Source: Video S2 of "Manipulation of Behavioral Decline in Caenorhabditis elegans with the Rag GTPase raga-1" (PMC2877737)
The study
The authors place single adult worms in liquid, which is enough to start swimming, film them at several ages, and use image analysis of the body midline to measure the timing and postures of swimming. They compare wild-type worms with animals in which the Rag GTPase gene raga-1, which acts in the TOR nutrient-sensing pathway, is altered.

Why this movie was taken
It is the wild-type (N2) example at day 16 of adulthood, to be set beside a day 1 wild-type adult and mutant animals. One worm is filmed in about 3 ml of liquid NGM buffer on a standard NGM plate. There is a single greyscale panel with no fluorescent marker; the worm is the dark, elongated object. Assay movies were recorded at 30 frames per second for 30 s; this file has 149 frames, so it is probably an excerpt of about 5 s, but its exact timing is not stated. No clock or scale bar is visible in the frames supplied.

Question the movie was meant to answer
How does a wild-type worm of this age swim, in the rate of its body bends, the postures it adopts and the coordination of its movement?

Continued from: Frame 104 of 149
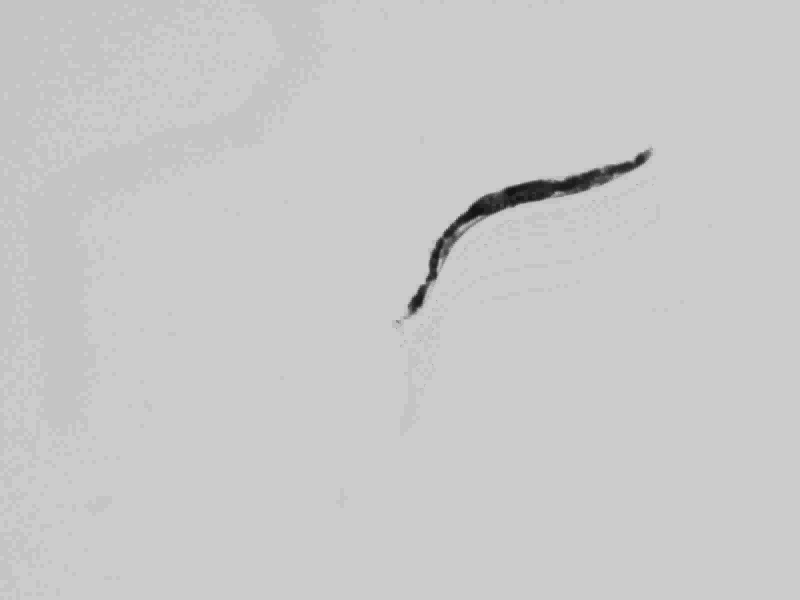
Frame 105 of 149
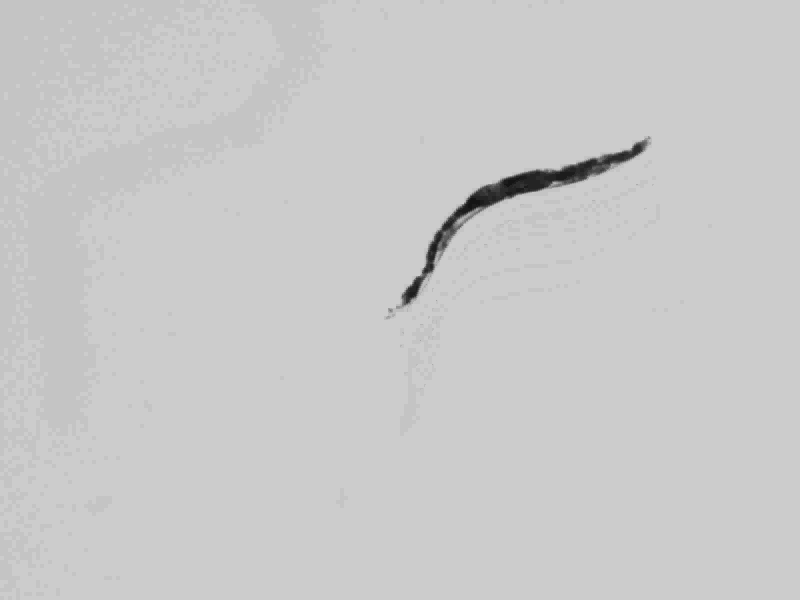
The worm adds to the counter-bend at its front while the outside drift carries the whole body along. The midbody, tail tip and anterior arch again move nearly together, broadside toward the arch's outer side, by a little under a thirtieth of a body length. This is close to the previous step, so the renewed drift has barely begun to fade, if at all.

The first dark stretch of gut moves slightly farther outward than the rest. It tilts by several more degrees at the narrow point behind it, and the specks ahead now trail along the same slant. Together with the slight lead in the last step, this makes further bending more likely than I allowed at frame 104. Muscle on the outer side of the neck is probably still shortening, although uneven flow could push the thin front passively.

The bend remains ahead of the arch, so head muscle is making a new bend that has not visibly passed to the midbody or rear.

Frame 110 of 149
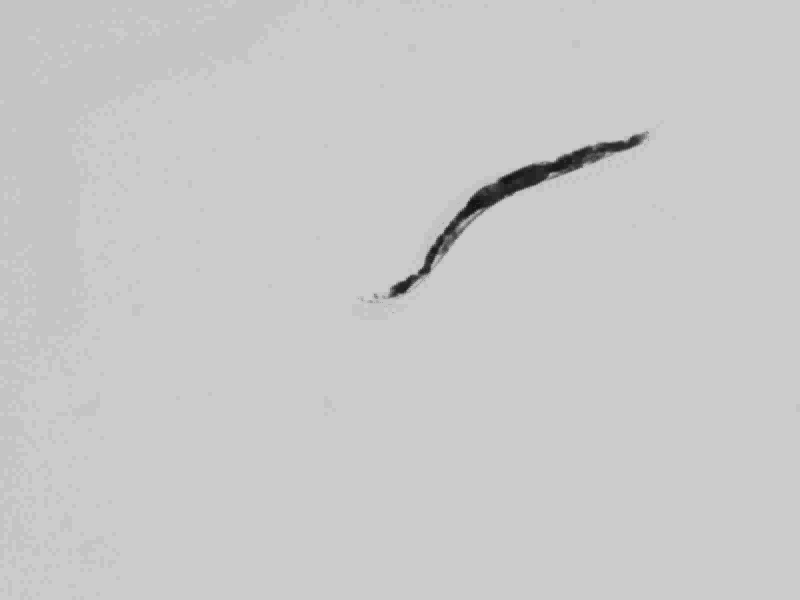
The worm carries its new bend back from the head: the counter-bend deepens while the anterior arch loosens and the thick midbody begins to turn. The sideways drift stops after frame 106. The background marks, redrawn in that frame, appear shifted by nearly the same distance and direction as the worm has slid since frame 95, about a quarter of a body length. The plate or camera therefore moved, and the worm was not swimming or being carried by the liquid, so passive bending by flow, which I allowed at frame 105, is unlikely.

The first dark stretch of gut tilts outward by roughly 20° over five frame steps, and the specks in the clear head end slant further the same way. Muscle on the outer side of the head and neck is probably still shortening.

Behind it, the gut in the arch straightens from the front, so what remains of the old curve lies deepest in the midbody, which also rotates several degrees. The rear's slight curve fades. The old bend is thus moving tailward with the new one following it, so coupling is not lost, though relaxation with cuticle recoil could also open the arch. The rear has yet to join the new bend.

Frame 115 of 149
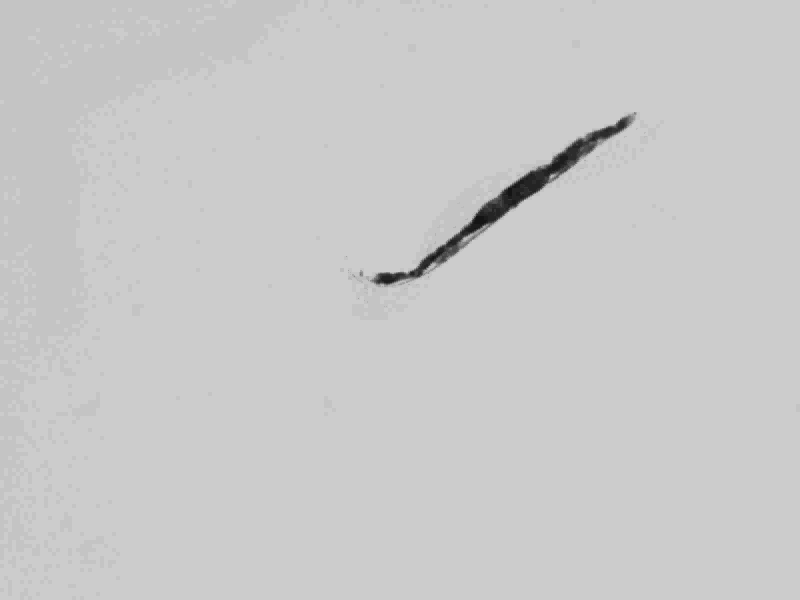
The worm spreads the unbending through its whole trunk, so the old arch disappears and the body becomes a J: a hooked front on a nearly straight midbody and rear. The first dark gut stretch turns outward steadily, by roughly 25° over five frame steps, but the anterior gut behind it turns nearly as far the same way. The kink between them therefore sharpens only slightly, and most of the change is the arch opening.

Midbody and rear rotate the opposite way, as expected in a free swimmer whose torques must nearly balance. The tail tip lags this rotation, so the last part of the body now curves about 10° in the arch's old sense. The old bend has thus reached the tail, weakly, as the last stage of a tailward wave; drag on a passive tail could add to the lag. Muscle on the arch's inner side is probably relaxing, with cuticle recoil helping; active shortening opposite would show as bending clearly past straight.

This repeats the posture of frames 4 to 5. One cycle therefore takes about 110 frame steps, or 3.7 s at recording rate, against about 0.5 s in young adults.

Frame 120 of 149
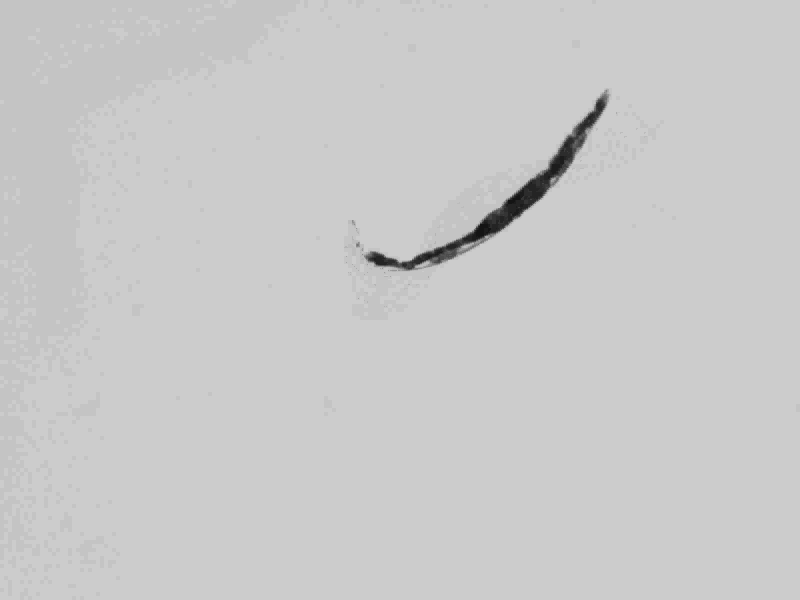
The worm now drives its trunk past straight into a broad C, the active contraction that frame 115 left unproven. The anterior gut turns about 15° to 20° and the rear 20° to 25° the opposite way, steadily over five frame steps, while the thick midbody turns little. The tail tip turns fastest and loses its lagging curve. Recoil can return the body to straight but cannot bend it beyond, so muscle along the newly concave side is probably shortening while GABA neurons inhibit its opposite.

The clear head end, visible again, hooks strongly inward, although compression hides when it got there. Front and rear flex almost together after the head's clear lead, as expected for a long, overlapping swimming wave.

This J-to-C change repeats frames 5 to 11 at similar speed, strengthening the estimate of roughly 3.7 s per cycle at recording rate. The trunk has been turning steadily in this direction since about frame 110, some 0.33 s, and is still going, already longer than a young half-cycle. The stroke itself is therefore slow. The head's long stay on the other side before it adds further delay.

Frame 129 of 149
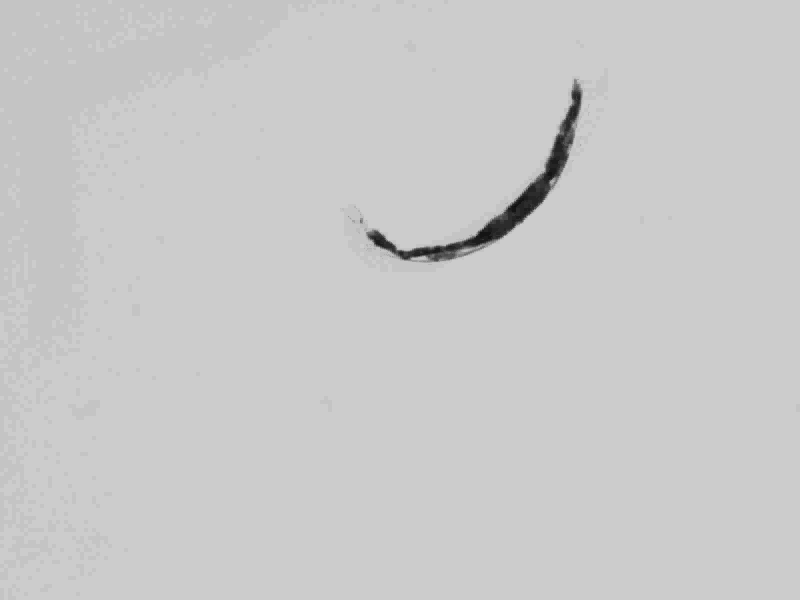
The worm brings its C-shaped bend close to its peak, while the clear head end begins to let go of its hook. The first dark gut stretch and the rear each turn inward by about another 20°, while the thick midbody barely rotates. Most of this happens in the first five frame steps, then the rear tip slows to a creep. Such slowing is expected as muscle shortening along the inner side meets stretched cuticle and fluid drag; a weakening motor drive would look similar.

The strongest curvature has moved back from the head hook into the neck and trunk. Specks in the clear end now lie almost in line with the first gut stretch, partly because that stretch has turned to meet them, though the faint tip makes the opening's timing uncertain. This head-first release with continued rear flexion resembles frames 11 to 25. It supports a repeating tailward wave with a cycle near 3.7 s at recording rate, despite the irregular movement between.

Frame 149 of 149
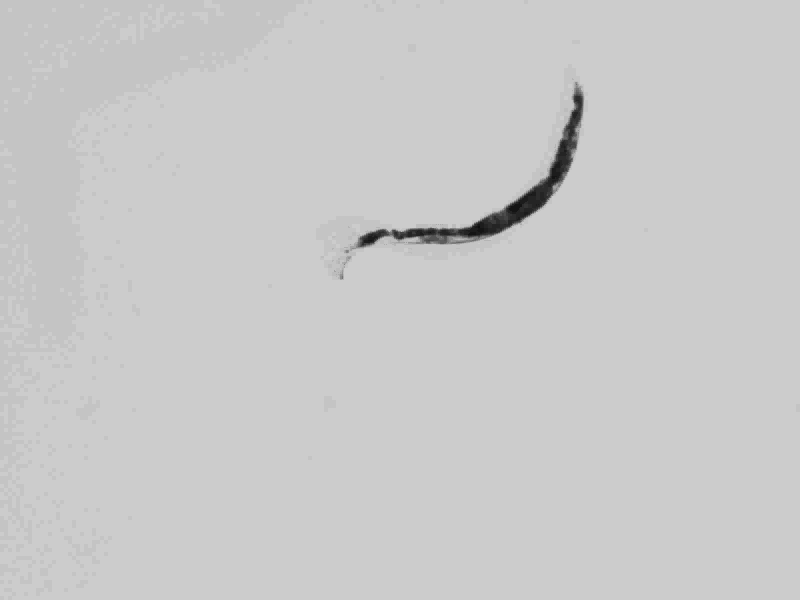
The worm makes its next return stroke from the head while its rear holds the old bend, so the C becomes an S. The clear head end barely moves for about three frame steps, swings through straight and hooks the opposite way over roughly fourteen, then slows. The first dark gut stretch follows, turning by about 60°; the anterior gut straightens by about 10° to 15°, while the bend between midbody and rear persists or tightens slightly. Muscle on the newly concave side of the head and neck is probably shortening while posterior muscle stays active or relaxes late.

This repeats frames 16 to 34 about 115 frame steps later, supporting a head-led wave with a cycle of 3.7 to 3.8 s at recording rate. The delay has two parts. The head swing takes nearly 0.5 s, so strokes are slow. The two halves of the cycle are also unequal: the front stayed bent to one side for about 80 frame steps (frames 27 to 107) but to the other for only about 34. This old worm keeps its basic bending pattern, but slowly, with S postures and irregular tail timing. The excerpt spans little more than one cycle and cannot separate neural from muscle decline.

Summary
An adult worm swims by alternately contracting dorsal and ventral body-wall muscle. Motor neurons excite one side and inhibit the other, while the pressurised, elastic cuticle resists each bend. Times assume 30 frames per second.

This worm formed a one-sided C from a shallow S by frame 11 (0.3 s), then the head reversed while the rear kept its bend (frames 25 to 59, 0.8 to 1.9 s). The new bend crept back along the gut, but the rear straightened, overshot and flexed back out of step near frame 89 (2.9 s). The bend then spread into the midbody (frames 89 to 105) and reached the tail weakly near frame 115. A second head reversal followed it through the trunk into another C by frames 120 to 129 (4.0 to 4.3 s), and a third followed by frame 149 (4.9 s).

The slide at frames 96 to 106 was the plate or camera moving: once redrawn at frame 106, the background marks had shifted by nearly the same quarter of a body length as the worm. Relative to those marks, the worm made little net progress, under a tenth of a body length in all.

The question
The movie answers for this one worm. It bends slowly: matching postures 110 to 115 frames apart (5 to 116, 11 to 122, 34 to 149) give about 3.7 s per cycle, or 16 per minute. The day 1 wild-type companion movie cycles every 17 to 18 frames, about 1.7 per second at the same assumed rate, so this worm is roughly six times slower; the day 16 raga-1(ok386) worm takes about 31 frames. It adopts C postures (frames 11, 120 to 129), but S postures and front hooks are prominent (frames 1, 44, 59, 97, 149). The head leads and bends generally spread tailward, but the rear acted irregularly at frames 70 to 89. The cycle is lopsided: the front stayed bent one way for about 80 frames and the other for about 34, and the rear bent up to about 44° one way but only about 10° the other, whereas both companion worms bend both ways along the whole body. One animal, little more than one cycle and uncertain playback speed cannot establish an average rate, a wild-type norm or a cause.

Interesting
1. The rear flexed independently around frame 89. Weakened coupling between body segments or brief backward drive could explain this. I am moderately sure of the event and unsure of its cause. Calcium imaging of A- and B-type motor neurons and posterior muscle in old swimmers would test it.

2. The front folds repeatedly just behind the first dark gut stretch (frames 59, 74, 115). Head and neck muscle may be better preserved than trunk muscle, or the aged body may be locally more flexible there. The dark gut narrows at this point, which may exaggerate the fold; either explanation is a guess. Comparing curvature and muscle-fibre integrity along the body across ages, and bending stiffness in paralysed animals, would separate them.

3. The dark gut is uneven, thin anteriorly beside a thick midbody, unlike the more even gut of the day 16 raga-1(ok386) worm. Other work describes intestinal atrophy and uterine tumours in old hermaphrodites (PMC6108400); either is possible, but two animals cannot show it. High-resolution imaging with gut and germline markers, matched to each worm's swimming, would test whether such changes hinder midbody bending.

